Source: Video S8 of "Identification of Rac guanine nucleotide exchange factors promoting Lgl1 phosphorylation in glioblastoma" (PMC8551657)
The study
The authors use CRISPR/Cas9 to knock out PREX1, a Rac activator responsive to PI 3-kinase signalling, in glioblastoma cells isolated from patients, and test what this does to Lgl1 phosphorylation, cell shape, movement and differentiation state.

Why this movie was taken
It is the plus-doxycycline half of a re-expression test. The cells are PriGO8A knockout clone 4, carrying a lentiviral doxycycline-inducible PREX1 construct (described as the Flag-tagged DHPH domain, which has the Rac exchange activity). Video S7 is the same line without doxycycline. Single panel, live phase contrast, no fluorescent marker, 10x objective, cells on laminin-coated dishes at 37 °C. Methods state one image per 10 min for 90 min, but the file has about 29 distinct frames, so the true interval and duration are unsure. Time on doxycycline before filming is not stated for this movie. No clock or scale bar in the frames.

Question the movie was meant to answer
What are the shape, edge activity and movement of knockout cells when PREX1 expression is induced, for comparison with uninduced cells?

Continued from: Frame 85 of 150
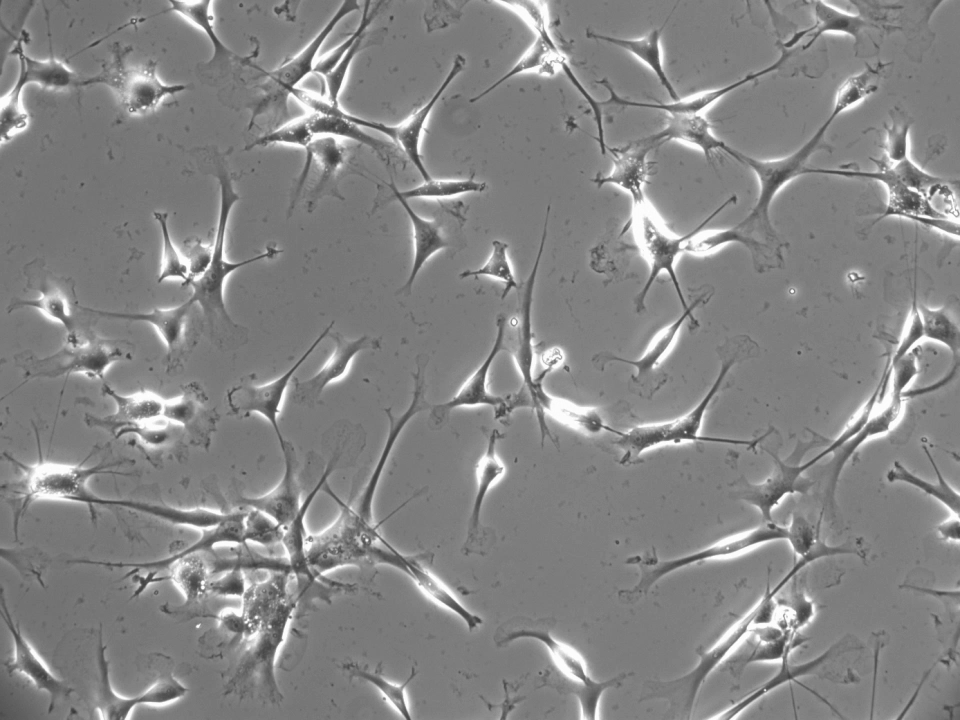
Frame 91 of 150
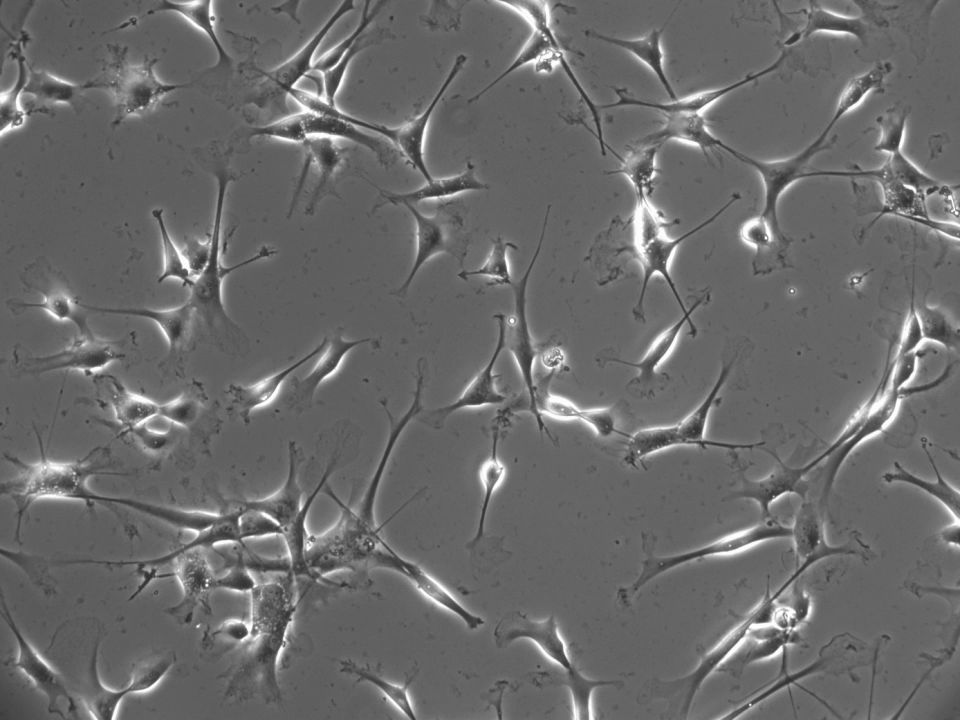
Contact loss again leads to different outcomes. The bright spindle on the right-hand cluster's outer flank breaks away and ends up as a compact, phase-bright body beside the fan below its Y-shaped neighbour. Myosin contraction after the contact failed is likely; mitotic rounding is possible. On the cluster's opposite flank, a small ragged patch becomes a broad, thin lamella, so protrusion continues close to a contracting cell.

Near the lower-left cluster, a cell drops its long downward process and becomes a straight spindle with a ragged fan at one end, again exchanging several arms for one axis. The freed central spindle narrows its lower tail to a thread, still anchored by a pale fan.

Re-spreading offsets this: the bottom bright spindle flattens into a broad sheet, and the cell beneath the upper-left cluster opens a flank lamella, probably through renewed Rac-driven actin assembly. All this arrives in one recording step, so order, speed and PREX1's share stay unresolved.

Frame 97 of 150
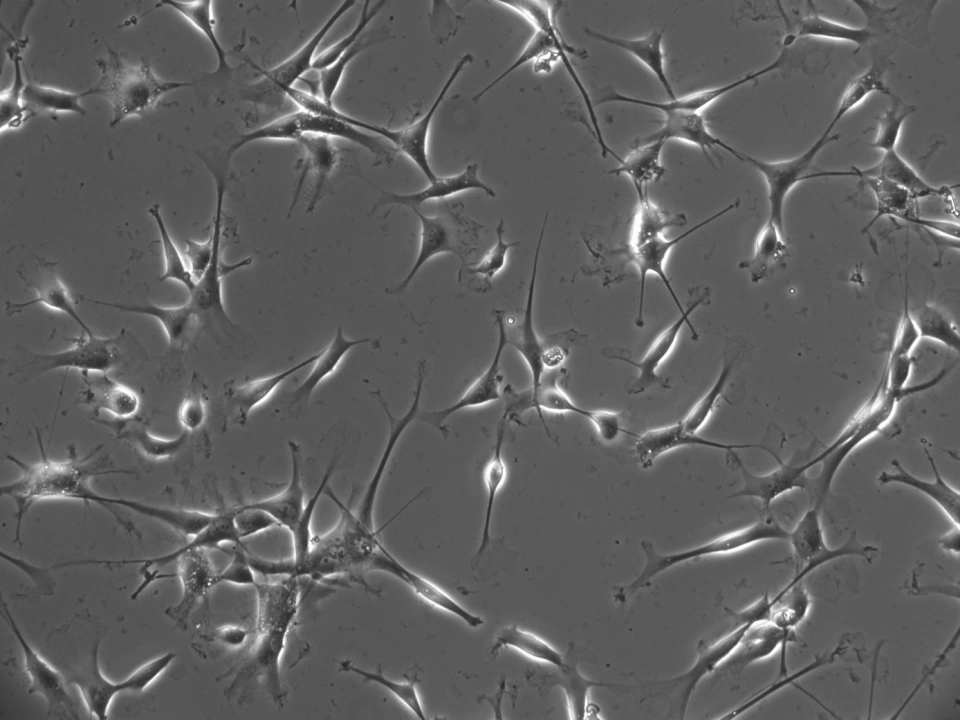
Flattening and rounding again trade places over this step. The compact body below the Y-shaped cell lengthens into a teardrop, its narrow end against that neighbour's stalk and its broad end on the ragged fan. It has not visibly split, so reversible contraction now looks likelier than mitotic rounding, and the fan I treated as separate may belong to this cell.

In the crowded left-hand group, the opposite happens: its clustered bodies pull apart, two becoming compact and phase-bright while the third stretches into a crescent. Lost cell contacts and myosin tension could explain this; mitotic entry is possible.

Two new sheets fail to last. The lamella on the right-hand cluster's flank breaks down to ragged remnants, and the bottom cell's broad sheet narrows back to a spindle. Probably Rac-driven protrusion was not stabilised by durable integrin adhesions. Nearby, the small isolated cell pulls in its side points but opens a fan at its lower end. Most other cells stay in place.

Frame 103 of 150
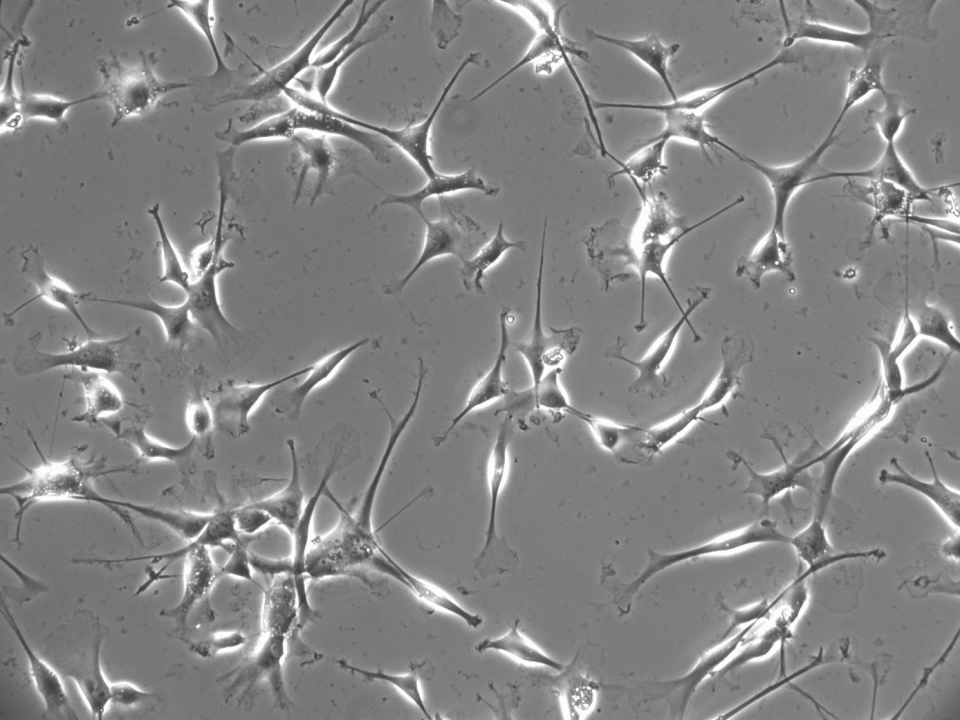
These cells keep redistributing their spread area: compact cells re-extend while neighbours lose side arms. In the crowded left-hand group, one recently rounded cell becomes angular again without visibly splitting, and the crescent beside it thickens but stays curved, still reaching toward the third cell. That third cell stays compact, so mitosis remains open only for that one. The freed central spindle also lengthens from its swollen middle and widens its lower fan, which suggests that end has kept its grip on the laminin.

Right of the central trio, the formerly star-shaped cell loses its long process toward the cell at lower right, leaving only a thread, and lines up with its neighbours in a curved chain, probably as adhesion fails and tension redraws its axis. Among the lower-left cells, a V-shaped pair's outer arm shortens to a stub while the partner's lamella broadens; a cluster process opens a larger, thin fan, plausibly through Rac-driven branched actin. All this shares one recording step, so order and speed are unknown.

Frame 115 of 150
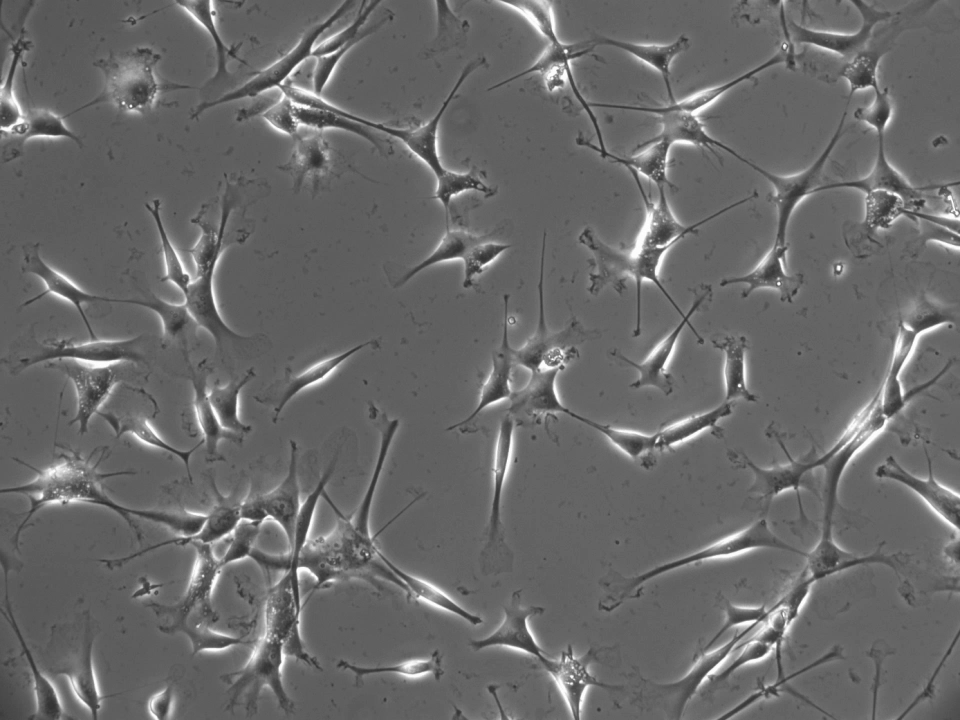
Recoil from a failed contact and re-spreading now happen side by side in the crowded left-hand group. A spread cell first drops the long process that reached the spindle to its right and shortens into an angular body. The compact cell it now lies against then lengthens into a flat spindle without visibly splitting, so mitosis loses its last candidate in that group, and reversible contraction with regrown integrin adhesions looks likelier. Near the bottom edge a different cell breaks from its neighbours late on and rounds up; mitotic entry remains possible there.

Fans stay short-lived. The curved chain's outer cell loses its broad fan early and becomes a narrow column, while the lower-right spindle widens its end fan, then narrows it again. A long process in the lower-left cluster shortens more gradually into a thick, blunt arm, which suggests steady myosin pull with stepwise adhesion release. Beside the bottom spiky cell, a spindle broadens into a triangular cell, probably through renewed Rac-driven actin.

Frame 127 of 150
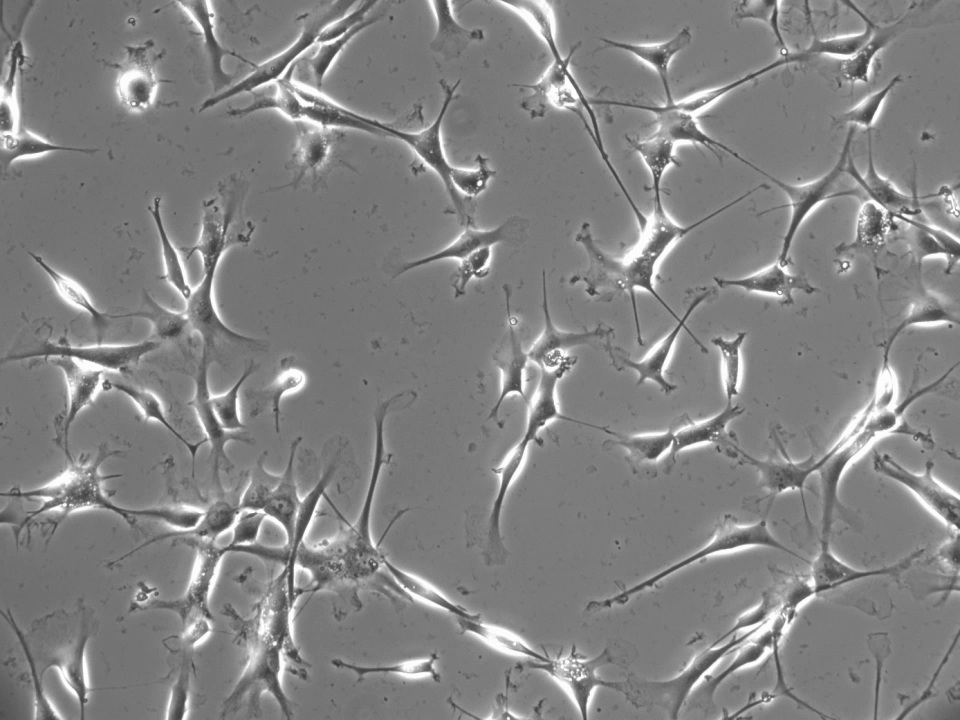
Contact now realigns some cells, while others give up their spread shape. The triangular cell beside the bottom spiky cell first touches the tip of a spindle from the lower-left cluster, then narrows into a phase-bright spindle bridging the two. Adhesion at both ends with myosin tension along that axis could explain it. The freed central spindle also rejoins the trio's lower cell, which narrows too.

Outgrowth continues: the thick, blunt arm in the lower-left cluster opens a fan and then lengthens behind a thin, curved sheet, so its shortening was not a lasting withdrawal. Rac-driven branched actin is the likely motor.

The isolated spindle to the right of the crowded left-hand group first spreads its lower end, then collapses into a bright round body on a thin tail. The spiky cell at upper left rounds more progressively. Contraction or mitotic entry could explain either. The rounded cell near the bottom edge lengthens again without visibly splitting, weakening mitosis there.

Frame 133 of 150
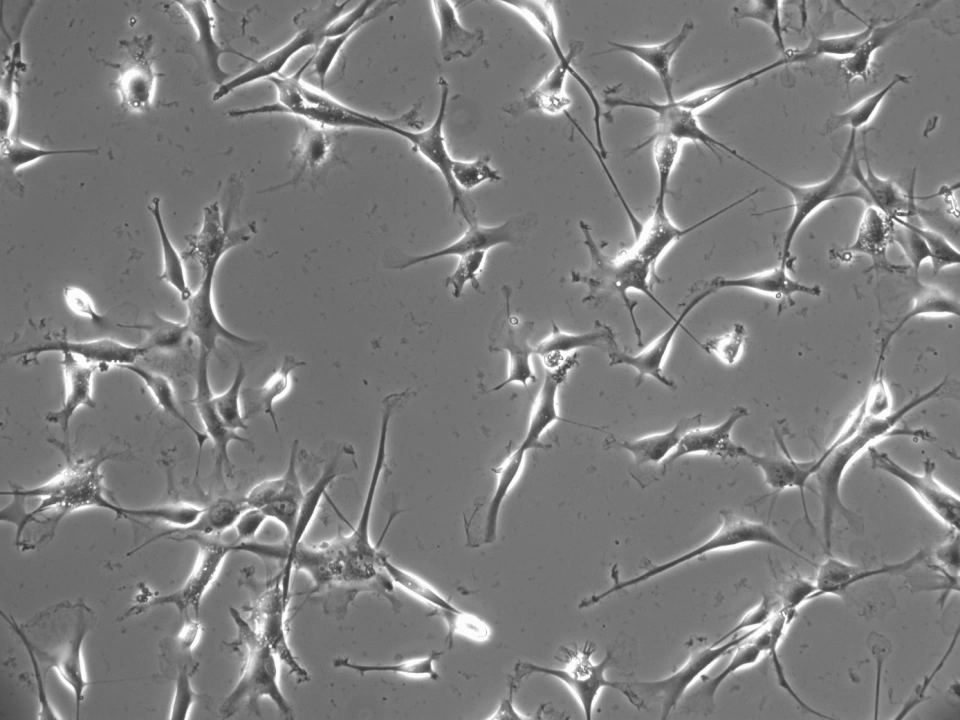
The bridge to the bottom spiky cell fails, and the recoil that follows suggests it was under tension: the phase-bright spindle drops that contact and shortens into a compact body still joined to its lower-left cluster partner. The spiky cell stays put with its radiating spikes, so the recoil is mostly one-sided. The narrow column cell likewise leaves the curved chain and rounds up at its far end, and a spindle at left pulls in its outer process into a teardrop. Myosin shortening after adhesion release fits all three; mitotic entry is not excluded.

The round body on a thin tail to the right of the crowded left-hand group re-extends several processes without visibly splitting, so reversible contraction is likelier there.

The freed central spindle's lower fan collapses to a blunt tip beside ragged remnants, and the cluster arm's curved sheet shrinks too, so neither Rac-type front lasted. The chain's remaining pair opens thin lamellae. All this comes in one recording step; order and PREX1's share stay unknown.

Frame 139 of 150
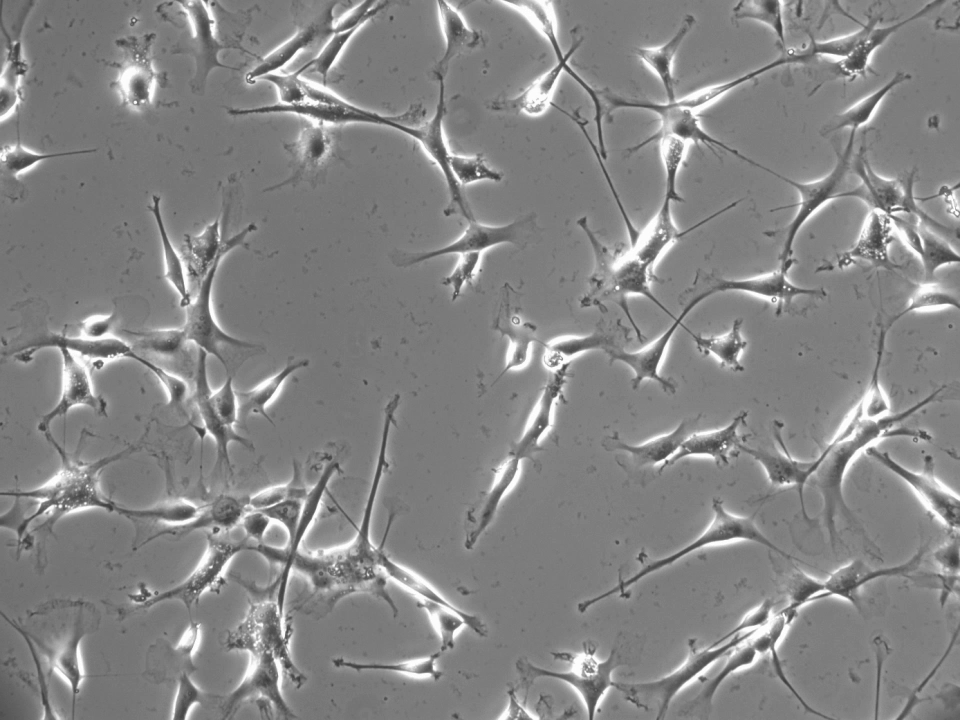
Re-spreading is now prominent: all three cells that had just recoiled flatten again, and none visibly splits. Their rounding was therefore probably reversible contraction after adhesion release, and the mitotic entry I left open now looks unlikely. The compact body on the lower-left cluster's arm becomes a small angular cell with several feet, still beside its partner. The narrow column cell's rounded end turns star-shaped, and the teardrop at left flattens against its neighbour. New integrin grip on laminin plus Rac-driven actin assembly would fit.

Contraction continues elsewhere: the left cell of the central trio pulls in its skirt and becomes compact and phase-bright on a thin tail. Established tips thin out too. The cluster's long arm loses its end fan but keeps its length, so protrusion can fade while the tip still holds. The freed central spindle tapers to a point, and the cell it rejoined loses its thin side thread to the neighbouring pair.

At the upper edge, one cell opens a broad, thin lamella, and another joins the upward process of the cell below it. Order within this single recording step, and PREX1's share, remain unknown.

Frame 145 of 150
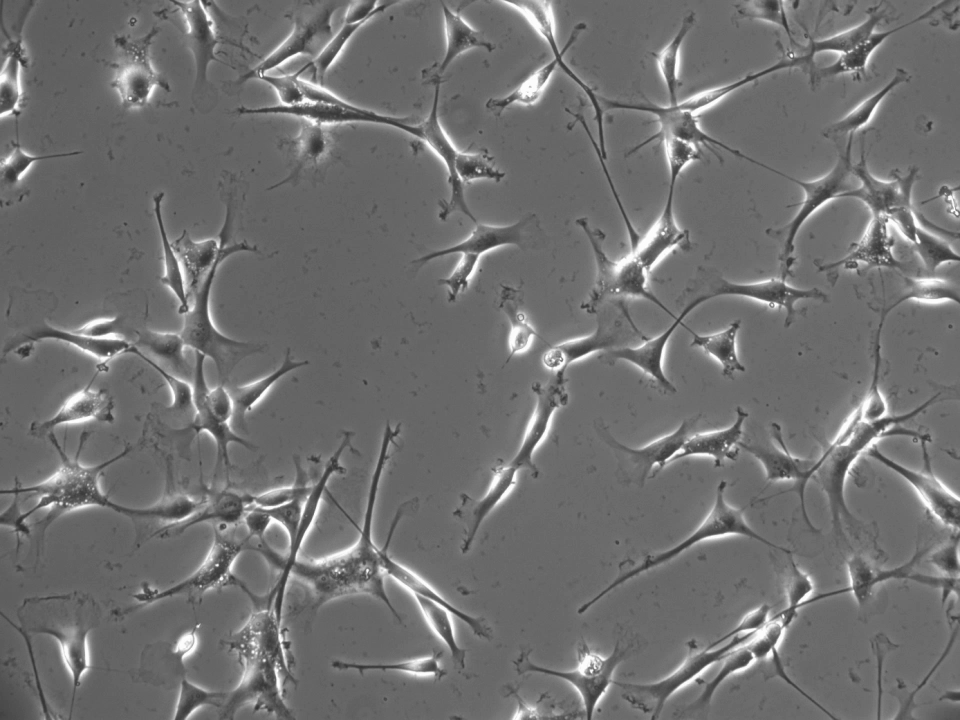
Recoil and process rearrangement still run side by side. At left, a spread cell gives up its broad hold on the spindle above and shortens into a compact oval, keeping only a thin thread to that group. Lost adhesion followed by myosin contraction fits, with the thread a probable remnant of the old attachment. A small bright spindle near the lower-left corner also rounds up, and the left cell of the central trio stays compact and phase-bright; mitotic entry cannot be excluded in either.

Near the upper edge, a bright teardrop pulls its swollen body into a slim spindle between two ends and stays phase-bright, so it changes axis rather than flattening; its ragged end fan draws in. The small angular cell on the lower-left cluster's arm trades its feet for a slim spindle lying along its partner.

Long processes also change independently: the cluster's long arm shortens slightly and forks at its tip, so its hold was incomplete, while the adjacent process lengthens. Right of centre, a trio of cells loses a long, thin side process, leaving a ragged stub. These changes share one recording step, so order and PREX1's share stay unknown.

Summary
These knockout glioblastoma cells move by balancing three processes: actin pushes fans and lamellae, integrins grip laminin, and myosin probably pulls in whatever loses its grip. That machinery is inferred; only shapes are visible. At frame 1 they are already polarised and networked. From frames 1 to 37 one upper-right cell completes a crawling cycle: lamella ahead, body following, tail released. From frames 25 to 55 many cell-cell links break and tails recoil, leaving compact bodies. From frame 43 onward many flatten again without visibly splitting, so rounding was mostly reversible contraction. Between frames 61 and 115 new contacts form as others fail, and cells repeatedly trade side arms for one axis. By frames 127 to 145 recoil and re-spreading still run together, with no slowing. Most bodies move little per step, yet frames 1 and 145 show clear rearrangement, especially near the centre. The file holds 25 distinct images, six frames each; at 10 min per image they would span four hours, not 90 min, but the true interval is unconfirmed.

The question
The movie answers the question partly. The doxycycline-treated cells are spindles or multi-armed cells with long processes, ragged fans and broad lamellae (frames 1, 49, 115, 145). Their edges are active, though most sheets are short-lived (frames 67, 97, 133). Movement is mostly process extension, recoil and local repositioning; a few cells crawl about two cell widths behind a lamella (frames 1–37 at upper right, 43–67 at the left edge), then stall. In Video S7, the uninduced cells hold long thin processes for longer and show fewer broad sheets; successive images correlate more closely (about 0.81, against 0.65 here). The second line agrees in direction (S11 0.86, S12 0.75). That fits PREX1 raising edge turnover, as does slower movement of PriGO8A cells after PREX1 knockdown (PMC5352422). It is not proof: each is one field, equal intervals are assumed, expression is unmarked, and the original knockout clone (S2, 0.68) changes about as much per image as the induced cells. Isolated DHPH is constitutively active (PMC9645260), so this rescue need not behave like PI 3-kinase-regulated PREX1.

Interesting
1. Cells often recoil after contact loss, then re-spread (frames 49–61, 133–139). Links may carry tension, with Rac and then Rho activity alternating, as biosensors show at other cells' edges (PMC10724141). I am fairly confident of the behaviour, less of the cause. Laser-cut links with and without a myosin inhibitor, imaging Rac and RhoA biosensors.

2. The heavily granular, spiky cell at left shifts only about half its own width from frame 1 to 145, although it rounds, re-spreads and changes its radiating processes. It could be senescent, stressed, differentiated or expressing a different amount of PREX1. The lack of travel is clear; its state is a guess. Stain for Flag, senescence, vesicle and differentiation markers after tracking.

3. Cells come to lie end to end or bundled along shared processes (the curved chain at frame 115, the central string at frame 145, the lower-right strand). Neighbours may serve as tracks, as in neural precursor chains, or tension may simply align them. I am moderately sure of the alignment, unsure of guidance. Track labelled cells at shorter intervals, block N-cadherin, and compare with sparse cultures.

